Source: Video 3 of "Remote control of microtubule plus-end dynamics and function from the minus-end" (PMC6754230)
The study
The authors use live imaging and mathematical modelling in budding yeast (S. cerevisiae) to ask how kinesin motors are distributed along cytoplasmic (astral) microtubules, which grow from the spindle pole bodies (SPBs, the yeast centrosomes), and how this is controlled.

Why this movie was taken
It shows a mutant form of the kinesin Kip2, in which serine 63 is changed to alanine (S63A), a change known to reduce Kip2 phosphorylation. The mutant protein carries three superfolder GFPs (Kip2-S63A-3xsfGFP) and is expressed from its own locus. Companion movies show wild-type Kip2 and another kinesin, Kip3. Single greyscale panel; brighter means more GFP. An SPB marker (Spc72-GFP) was used in the matching wild-type Kip2 recordings; whether it is also present here is not stated. Spinning-disk microscopy, 17 z-sections 0.24 µm apart; figure images are sum projections. 80 frames, one every 1.07 s (about 85 s), played 3 times faster; the file may contain repeated or blended frames. No printed clock or labels. Scale bar 2 µm.

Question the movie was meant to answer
Where along the cytoplasmic microtubule is the mutant Kip2 found, and how does its signal move over time?

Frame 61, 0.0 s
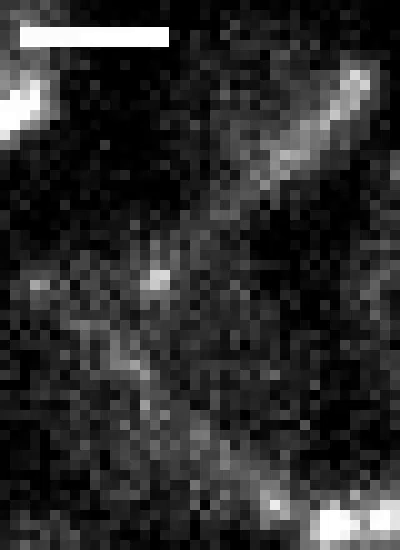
Kip2 is a kinesin that walks toward microtubule plus ends, where it promotes growth and delivers partners such as Bik1 and dynein, which helps position the spindle. Budding yeast cytoplasmic microtubules have their minus ends anchored at the SPBs in the nuclear envelope, while their plus ends explore the cytoplasm and cortex. A motor can load at the SPB and travel the whole length, or land anywhere on the lattice. Lattice landing should make the signal build up toward the plus end, as each segment carries its own arrivals plus traffic from behind. The S63A mutant tests whether phosphorylation restricts where Kip2 gets on.

At this moment Kip2-S63A already occupies much of two microtubules (or thin bundles), roughly 4 µm long in projection. On one, the motor is sparse beside a compact focus, then denser along the outer half up to a bright far end, as expected if motors join along the shaft. The other is fainter and patchier, with a bright spot at its distal end. The two inner foci lie about 1.6 µm apart and are probably the SPBs of a short spindle, though without a confirmed SPB marker this polarity is provisional. The intense patches at the margins may belong to neighbouring cells. One frame cannot show direction or speed of movement.

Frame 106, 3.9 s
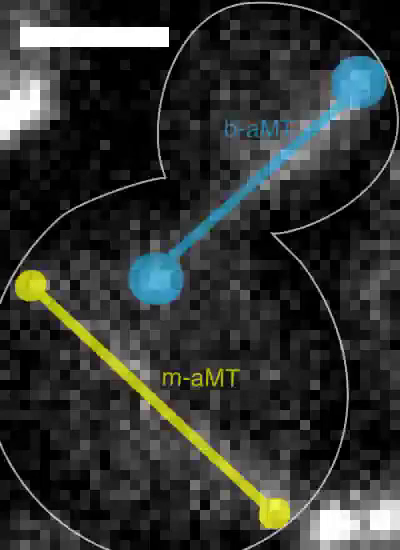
The Kip2-S63A pattern has not changed: the same signal is held still while the authors mark the anatomy, so there is still no information on motor movement. The outline shows a budded cell with one astral microtubule (b-aMT) running from inside the mother through the neck to the bud cortex, and another (m-aMT) crossing the mother to the cortex away from the bud. This fits a short preanaphase spindle with both SPBs still in the mother, each pole sending a microtubule to a different compartment to position the spindle, though the marks do not state which ends are the SPBs.

On the b-aMT, the denser motor stretch begins close to the neck and continues through the bud. Lattice landing could explain that rise, but a local effect of the bud or several overlapping microtubules could too. The m-aMT carries less motor, so the two poles may not supply or recruit Kip2 equally. The intense marginal patches lie outside this cell, supporting neighbours as their source.

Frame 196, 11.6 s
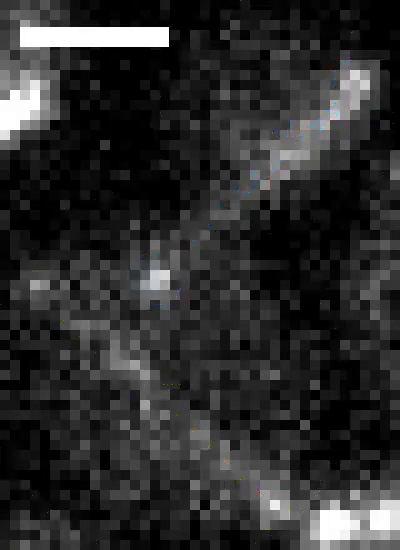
Kip2-S63A has not visibly redistributed. The same motor pattern was held still under the anatomical marks and is now uncovered, so this interval says nothing about how fast motors move, land or leave.

The uncovered b-aMT does sharpen the spatial evidence. Beyond the compact focus in the mother, motor is scarce for roughly a micrometre, then increases through the neck and bud to a bright cortical end. If the focus is the SPB, motors loading only there and walking at constant speed without detaching should give a roughly even profile along the shaft. The rise therefore fits S63A motors also landing on the lattice, although slowing on the way or overlapping microtubules could produce it too. The m-aMT likewise has a dim stretch beside its presumed SPB focus, but its shaft signal is patchy, probably because few motors are bound.

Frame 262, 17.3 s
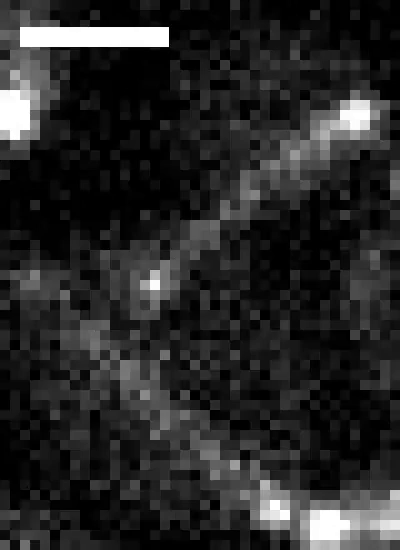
The bud microtubule bends and swings about its SPB anchor, and its reach into the bud shortens slightly while Kip2-S63A concentrates at its outer end. The presumed SPB focus hardly moves, but the far end shifts about 0.4 µm, partly sideways and partly back toward the SPB, so the projected length drops from about 3.75 to 3.5 µm within a few recorded steps. That is fast for microtubule shrinkage, so bowing or tilting out of the imaging plane probably contributes. The plus end may be sliding along or being pulled at the bud cortex; in wild-type yeast such pivoting is driven largely by the Kar9–Myo2 pathway and less by dynein (PMC3983083), though neither is visible here and passive pivoting is possible.

As it swings, the motor-rich outer stretch brightens, then the signal becomes most compact at the tip. Walking motors accumulating there would explain this, but so would a tilt that overlaps more of the microtubule in projection. Motor patches along the shaft cannot be followed confidently, so this gives no speed.

Motors now extend almost to the SPB focus, so the scarce inner stretch I stressed earlier is variable, though density still rises outward. The m-aMT keeps its bright end throughout, with an intermittent shaft signal.

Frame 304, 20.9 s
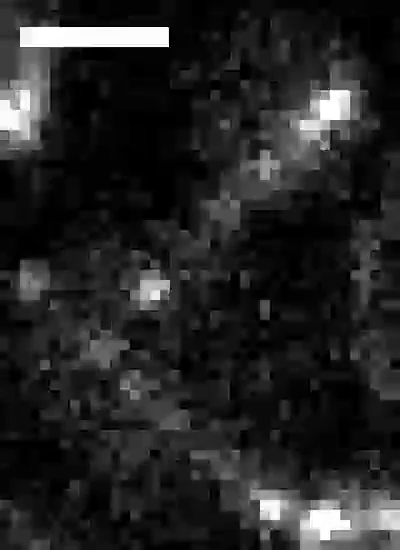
The bud microtubule keeps pivoting about its presumed SPB anchor without a detectable net change in length. Its Kip2-S63A-rich end shifts a further 0.3 µm or so across the bud, while the inner focus barely moves and the distance between them stays near 3.5 µm. The slight bow is mostly gone a step later, and the microtubule then swings as a fairly straight rod. Cortical dynein could still be drawing the tip along, but passive pivoting remains possible.

The motor stays concentrated at the moving tip, so the accumulation follows the microtubule end rather than a fixed cortical site. Behind it, the shaft signal is continuous at first, then patchier. Patches could be small groups of walking motors, but none can be followed reliably, and compression exaggerates the final breakup. The stretch beside the SPB focus empties and refills between steps, as sparse, irregular motor arrival there would allow.

The m-aMT's bright end stays put, so the swing is not whole-cell drift.

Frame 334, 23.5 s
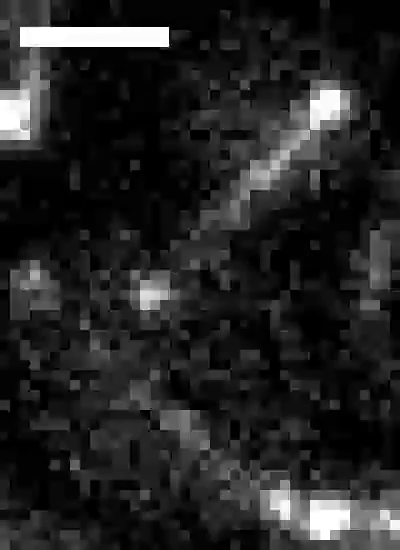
The bud microtubule nearly stops swinging, with Kip2-S63A lining most of its shaft. Over about two recorded steps it turns only some 3° and partly turns back, and the motor-rich end stays near 3.4 µm from the presumed SPB, so neither sustained cortical pulling nor net growth is detectable.

The shaft signal changes from patches to a nearly continuous, straight line covering about the outer two-thirds, while the stretch beside the SPB remains faint. Kip2 speckles walk at about 6 µm/min, or 0.1 µm/s, in wild-type yeast (PMC10130750), so motors would need about half a minute to travel from pole to tip. This filling-in is too quick for a new wave from the SPB. Motors landing along the shaft could contribute, but so could noise, or a microtubule that moves less during the z-stack and so looks sharper. A step at that speed spans only about 0.1 µm, so no patch gives a reliable speed over so short a time.

The m-aMT keeps its bright end, and its shaft signal still fluctuates, fading again near its presumed SPB.

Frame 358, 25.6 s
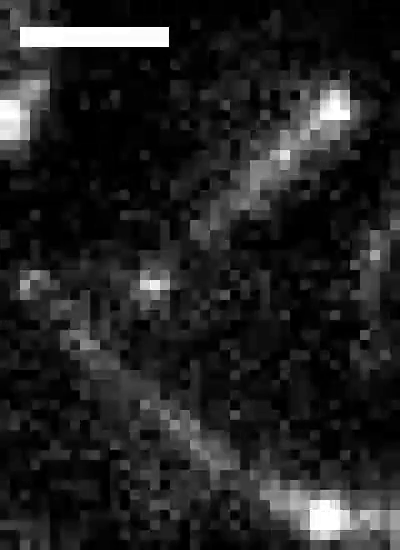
The bud microtubule still pivots: its Kip2-S63A-rich tip swings about 0.4 µm sideways in one recorded step, then returns most of the way over the next two. The quiet spell before it was therefore only a pause. The distance to the presumed SPB stays near 3.4 µm, so this is rotation without detectable growth or shrinkage. A reversal this quick argues against sustained pulling by cortical dynein; brief attachment and release, or passive pivoting, fits better.

Motor first extends close to the SPB, then leaves a gap of about 1 µm again, while the tip stays enriched.

On the m-aMT, Kip2-S63A now traces a dim, nearly continuous line from beside the presumed SPB to the far end, in three successive recorded images. Motors at about 0.1 µm/s would need some 40 s to cover it, so no wave from the SPB filled it. The microtubule probably became steadier during the z-stack, revealing motors already bound along it, though landing may contribute. Its profile rises less clearly than the b-aMT's.

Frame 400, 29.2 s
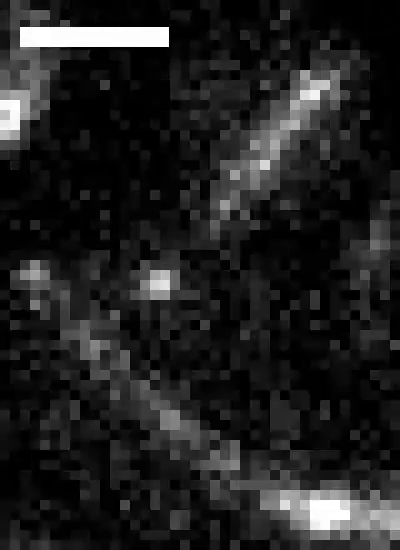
The bud microtubule pauses, then swings again as a lever anchored at its presumed SPB. Its Kip2-S63A-rich tip is nearly still at first, then moves about 0.5 µm sideways over the last two or so recorded steps, while the inner focus shifts by only about 0.1 µm. The two end near 3.3 µm apart. Each interval's change is too small to call, but the distance was about 3.75 µm at the start and 3.5 µm at 17.3 s, so the bud microtubule is losing reach by roughly 1 µm/min. That rate fits slow net shrinkage at the plus end, although increasing tilt could produce it too. The outer shaft now lies a little steeper than its base, as expected if the tip were drawn along the cortex, although passive bending would look similar.

During this swing the tip loses much of its brightness and the shaft profile evens out. Some motors may have left the end, but a tip moving during the z-stack would also smear, and faint signal remains near its previous position. Motor reaches nearly to the SPB, then a gap of roughly 1 µm reopens.

The m-aMT keeps its bright end and a dim, nearly continuous motor line, so its full-length occupancy was not a brief fluctuation.

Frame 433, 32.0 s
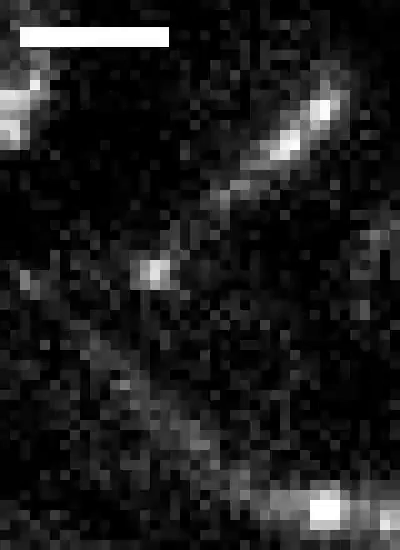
The bud microtubule goes on turning about its SPB end, by roughly 8° over three recorded steps, while Kip2-S63A resolves from an even line into two dense groups, one at the tip and one on the shaft behind it. The tip recovers its brightness so fast that the earlier loss was probably smearing as much as motors leaving.

The shaft group appears in three successive images about 2.4 µm from the SPB, while the gap to the tip narrows by roughly 0.1–0.2 µm. Walking at about 0.1 µm/s would close such a gap, but the group does not clearly move away from the SPB. Instead, the projected SPB-to-tip distance falls from about 3.3 to 3.1 µm, so slight shrinkage or tilting could explain the narrowing. Each change is only one or two pixels, so directed movement remains unproven.

The stretch near the SPB stays sparse. The m-aMT keeps its bright end and a dim shaft.

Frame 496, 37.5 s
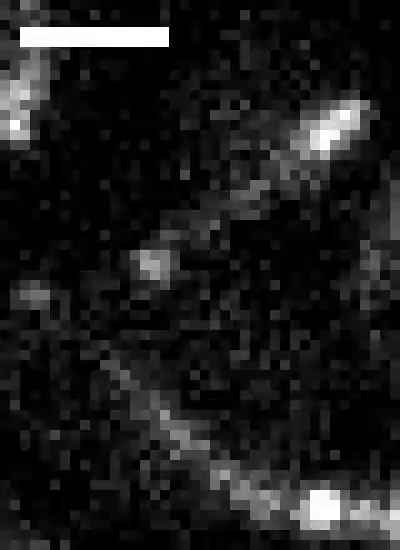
Kip2-S63A on the bud microtubule collects toward its plus end, the clearest hint so far of outward transport. The dense shaft group holds about 2.5 µm from the presumed SPB for roughly 3 s, while the distance to the tip stays near 3.2 µm. The shaft group then advances about 0.3 µm over the last three recorded steps and merges with the tip signal. That final advance matches walking at about 0.1 µm/s; taken with its earlier position the average is nearer 0.05 µm/s, and the slow approach could reflect crowding near the end. Landing between the groups or blur during the swing could mimic part of the shift.

The spindle itself turns. The m-aMT's pole moves about 0.2 µm along its own microtubule, while the bud-facing pole edges about 0.1 µm the other way. The pole-to-pole axis rotates by roughly 10° toward the line of the bud microtubule, with the spacing unchanged near 1.7 µm. Forces from both microtubules or nuclear movement could do this. The bud microtubule also pivots about 5°, mainly in the final step, and a faint trail of motors reaches almost to its SPB.

The m-aMT bows as its pole approaches its far end, as a microtubule held at that end would. Its motor line is dim near the presumed SPB and denser outward, so its profile now looks more like the b-aMT's.

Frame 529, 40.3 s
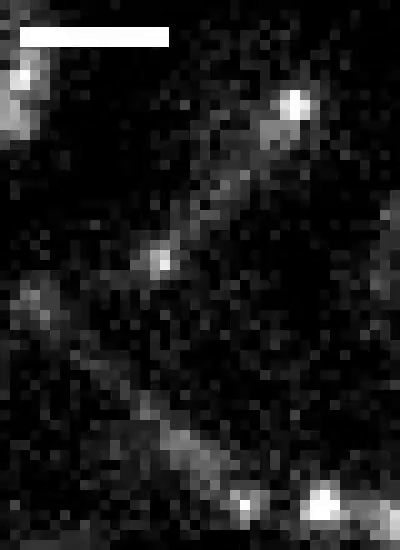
Both microtubules change shape, and Kip2-S63A stays with their outer ends. The bud microtubule swings about 11° around its SPB, while its projected length falls from about 3.3 to 2.8 µm in three recorded steps. That would be unusually fast for shrinkage alone in yeast, so tilting out of the imaging plane probably contributes. Either would help explain why the long motor patch condenses into a compact tip with a dim trailing shoulder. Shaft signal still reaches nearly to the SPB.

The m-aMT straightens within one recorded step, as if a bowed microtubule had slipped or been released at the cortex. Its motor line now runs from the SPB to a distinct small tip spot about 3.9 µm away, denser in its outer half. This spot is probably the same plus end that the authors marked at the start, about 4.4 µm from its SPB. It now lies about 0.4 µm further in, so this end has slipped along the cortex, shrunk or both, keeping motor on it. A gap now separates it from the stationary bright patch, which lies outside the outlined cell and so belongs to a neighbour; while the microtubule was bowed, its end could not be told apart from that patch.

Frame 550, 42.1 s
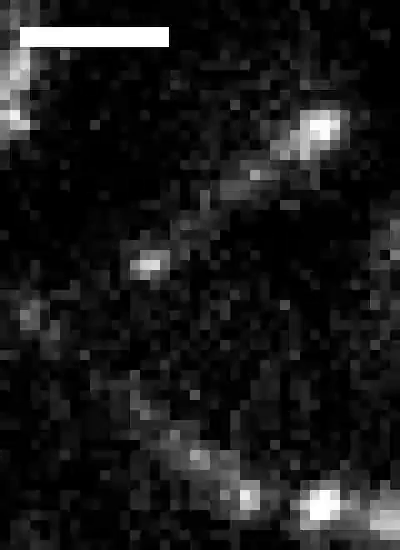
The bud microtubule is still turning about its presumed SPB, by roughly 11° over two recorded steps, and Kip2-S63A stays packed at its outer end. The tip moves about 0.5 µm sideways as the projected length partly recovers, from about 2.8 to 2.9–3.0 µm. That regain would be fast for yeast microtubule growth, though a shift of the bud-facing SPB of about 0.15 µm away from the tip accounts for part of it. A shaft tilting back toward the imaging plane fits better, so the earlier shortening was probably largely tilt as well.

The other pole also moves, by about 0.2 µm deeper into the mother, which shortens the m-aMT's reach to about 3.7 µm with its tip nearly still. Since 32.0 s the spindle has turned by close to 20° toward the line of the bud microtubule, without clear elongation.

Behind the bud tip, the motor forms a dense shoulder, then a sparser shaft patch, thinning toward the SPB. This outward gradient persists through the swing, but no patch can be followed from step to step.

The m-aMT keeps its tip spot about 1 µm short of the stationary bright patch, which supports treating the patch as separate. Its outer half stays occupied while the inner part thins to nearly background, again consistent with few motors near the SPB and more joining along the shaft.

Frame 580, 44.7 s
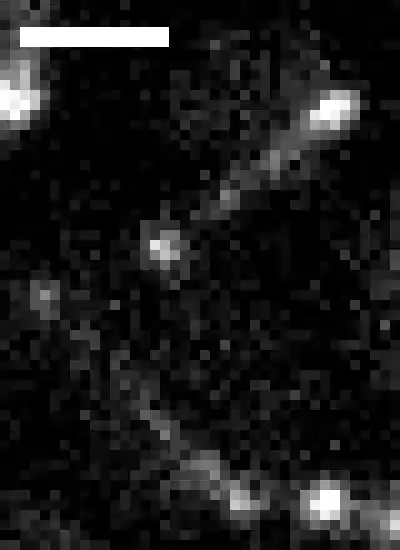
The short spindle shifts as one unit along the bud microtubule, toward the bud. Both presumed SPBs move about 0.3 µm in the same direction, and their spacing stays near 1.7 µm. That strengthens their identification as the two poles of one spindle. The bud microtubule's tip moves first, about 0.2 µm sideways, and the poles follow, leaving its length near 2.9 µm. Cortical dynein drawing it along the bud cortex could produce this, though passive nuclear movement remains possible. The m-aMT does not lengthen (about 3.8 µm) and its tip stays nearly in place, so growth pushing off the mother cortex is unlikely. The bright neighbouring patch barely moves, arguing against field drift.

Kip2-S63A stays packed at the bud microtubule's tip, with a dim trail nearly to the SPB. On the m-aMT, motor briefly traces the whole shaft, then thins near the SPB, while the outer part stays denser. Occupancy near the poles is therefore low and variable; this gives no speed.

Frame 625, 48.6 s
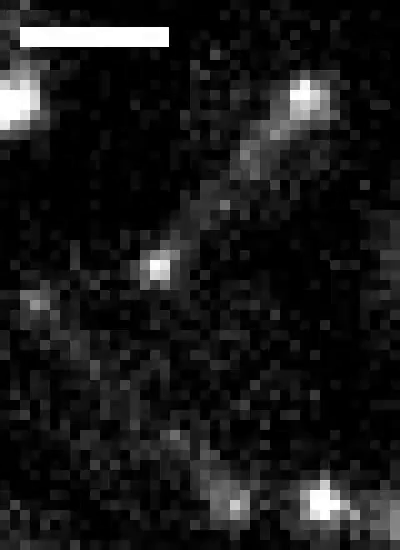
The spindle's move toward the bud does not last: the bud-facing presumed SPB drops back about 0.3 µm, roughly what it had gained, while the other pole shifts only about one pixel. Their spacing stays near 1.7 µm, so the spindle turns by roughly 8° rather than elongating. This reversal weakens the sustained dynein pull I offered last time; a brief cortical tug that let go, or passive nuclear movement, fits better. Most of the retreat accompanies a renewed swing of the bud microtubule, whose tip moves about 0.4 µm sideways over the last two steps. Its length stays near 3.0 µm, with no clear growth or shrinkage.

Kip2-S63A remains densest at that tip, which dims and spreads in the final step, probably through motion blur. Along the shaft, motors form a nearly continuous line almost to the SPB, then look patchier. The m-aMT keeps its 3.8 µm length; motors briefly line it end to end, then its middle fades. That places some motor near both poles, but shows no directed movement.

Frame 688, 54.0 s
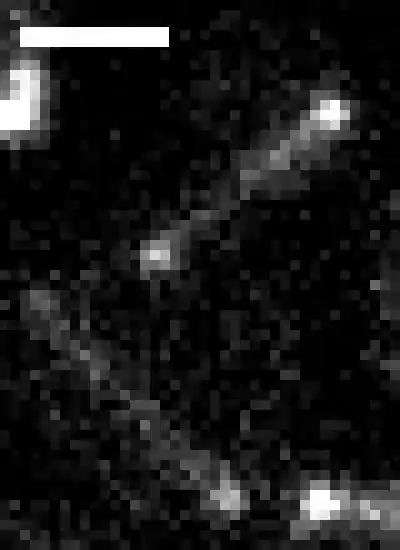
The bud microtubule wobbles in place for the first half of this interval, then swings steadily by about 13° around its presumed SPB over the last three recorded steps. Its tip moves about 0.5 µm sideways at a constant length near 3.0 µm, so growth or shrinkage is not driving it. The bud-facing pole shifts about 0.2 µm with this swing, while the other pole barely moves, so the spindle turns without elongating. A brief cortical pull could move both, though nuclear movement could also carry the microtubule.

Kip2-S63A stays enriched at the tip and on the outer half, thinning toward the SPB. Before the swing, the motor-rich shaft stretch lies about 1.0–1.3 µm behind the tip; afterwards the densest shaft signal lies only about 0.8–0.9 µm behind it. A group walking outward at about 0.1 µm/s could cover that over the three steps, but neighbouring patches come and go, so fluctuating occupancy or focus is as likely.

On the m-aMT, motors go from broken patches to a nearly continuous line, again showing occupancy reaching close to the SPB.

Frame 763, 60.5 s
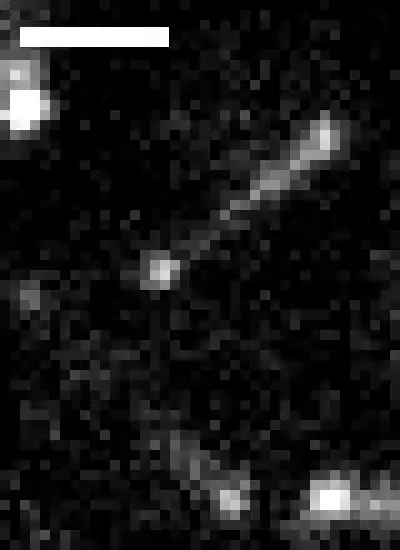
The bud microtubule stops acting mainly as a pivoting lever: it and its presumed SPB now shift together. The pole stays put for about two recorded steps, then moves roughly 0.25 µm, mostly sideways, while the tip moves a similar distance with only a few degrees of wobble. The other pole barely follows, so the spindle rotates about 10° without clear elongation. Brief cortical forces or nuclear movement could cause this. The microtubule ends near 2.85 µm, only about a pixel shorter, so real shrinkage cannot be claimed.

Kip2-S63A holds a compact, bright tip through most of the interval. In the last step the tip dims abruptly as the outer shaft just behind it brightens. Plus-end-directed walking cannot carry motors backward, so motor loss at the tip, motion or tilt are likelier explanations.

On the m-aMT, an intermittently continuous motor line fades until only its outer micrometre or so and the tip stand out, leaving occupancy near that SPB low and variable.

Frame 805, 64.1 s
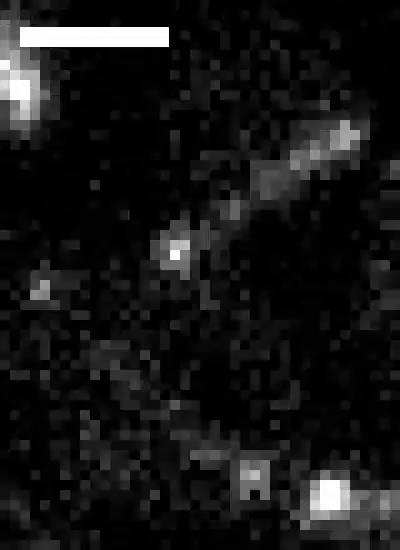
Both poles, and with them both microtubules, shift toward the bud, mostly in the last recorded step. The bud-facing presumed SPB moves about 0.3 µm over the interval and the other about 0.2 µm. The poles are now about 1.9 µm apart, against 1.7 µm at 48.6 s and 1.6 µm at the start. Within one interval the change is too small to call, so this points to slow spindle elongation or to a spindle tilting less, not to a sudden stretch. The m-aMT's tip moves about 0.4 µm, partly before its own pole, at a roughly constant length near 3.8 µm. It is not pushing from a fixed point on the mother cortex; a tug from the bud or nuclear movement fits better, and a similar advance earlier reversed.

The bud microtubule first swings by about 10°, swings back, then turns partway again, at 2.7–2.8 µm throughout.

Kip2-S63A at its tip dims further during the first swing, recovers within about two recorded steps, then dims again as everything shifts. That favours motion or focus over motor loss. On the m-aMT, motors briefly trace a line from the pole outward, then thin to faint patches.

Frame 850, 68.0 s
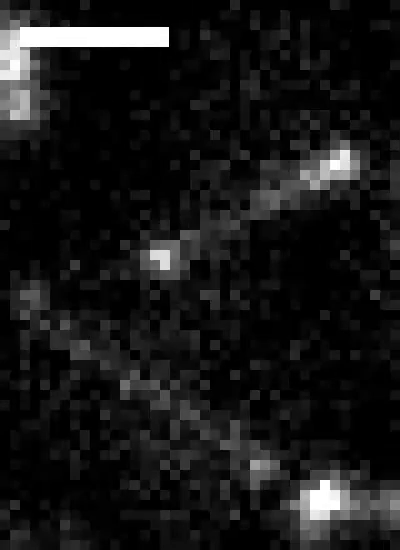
The spindle slips back from the bud, so the advance I described was another short excursion, not sustained dynein pulling. Both presumed SPBs retreat about 0.2 µm with little change in spacing, mostly in the first two recorded steps, the bud-facing pole no later than the far one. The m-aMT's tip does not retreat with them, and its length stays within about 0.1 µm, so growth is not demonstrated. Released tension at the bud cortex or passive nuclear movement could explain the return.

The bud microtubule swings one way, flips back about 10° in a single step, then rests, staying near 2.6–2.7 µm. Kip2-S63A brightens again at its tip before the flip, supporting blur over motor loss. By the end, motor tapers from that tip nearly to the SPB. A mid-shaft patch appears to shift outward 0.3–0.4 µm in two steps, faster than about 0.1 µm/s and too uncertain to call one moving group.

On the m-aMT, motors form a nearly complete line while its tip dims, so shaft occupancy again reaches close to the pole.

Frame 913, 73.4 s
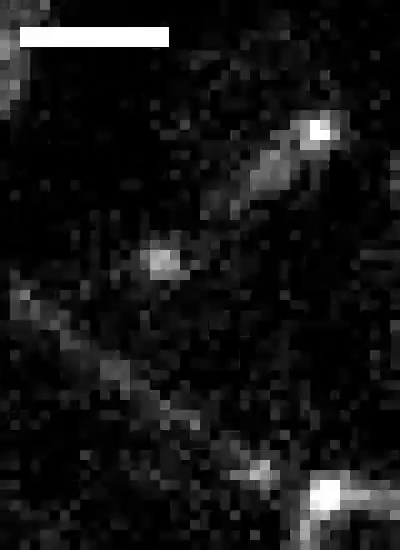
The bud microtubule rests for most of this interval, then pivots about 11° in the last recorded step. Its tip moves about 0.5 µm sideways while the bud-facing SPB stays nearly still and the length holds near 2.7 µm. This swing therefore neither needs growth nor visibly drags the spindle; a brief cortical tug or passive pivoting would suffice.

Kip2-S63A dims at the tip earlier, while the microtubule is still resting, recovers within about two steps, and then stays bright and compact through the swing. Lateral blur, which I favoured for the earlier dimming, thus cannot be the whole explanation; focus changes or real fluctuations in tip occupancy probably contribute. After the swing, a broad motor-rich stretch sits about 0.9 µm behind the tip, while the inner micrometre nearly empties, keeping the outward gradient.

The m-aMT lengthens from about 3.75 to 3.95 µm as its tip and pole move slightly apart, which could be slow plus-end growth or reduced tilt. Its motor line breaks in the middle, then becomes nearly continuous again. Its patches shift too irregularly here to give a walking speed.

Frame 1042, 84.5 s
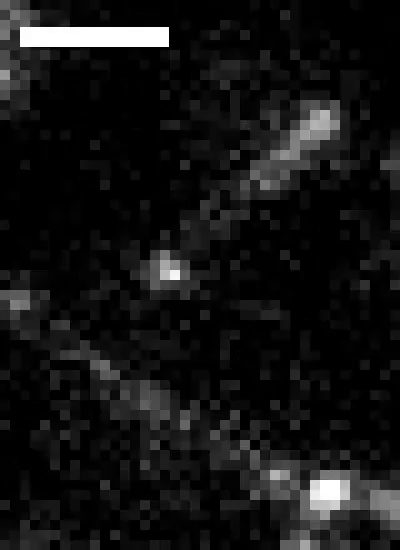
The bud microtubule keeps rocking about its SPB, and Kip2-S63A stays denser toward its outer end. Its projected length falls from about 2.75 to 2.4 µm within two or three recorded steps, then regains 2.9 µm over roughly 5 s. That is too fast for ordinary growth, so tilting is likely. The bud-facing pole then retreats about 0.35 µm from the bud, with the tip following partway, while the far pole barely moves; the spindle therefore turns again. The poles are now about 2.0 µm apart, against 1.9 µm at 73.4 s and 1.6 µm at the start. The spacing has crept up throughout, as in slow elongation of a short spindle, though less tilt could contribute.

Kip2-S63A lines the shaft almost to this pole, still rising outward, and the tip dims at the end with little swing, so motion blur alone does not explain it.

The m-aMT lengthens from about 3.95 to 4.1 µm, continuing a rise from about 3.6 µm near 55 s. That is nearly 1 µm/min, plausible as slow plus-end growth, though changing tilt could contribute. Motors dot its whole shaft. The mutant's distribution fits loading along the lattice as well as at the SPB, but no single run in this stretch gives a walking speed.

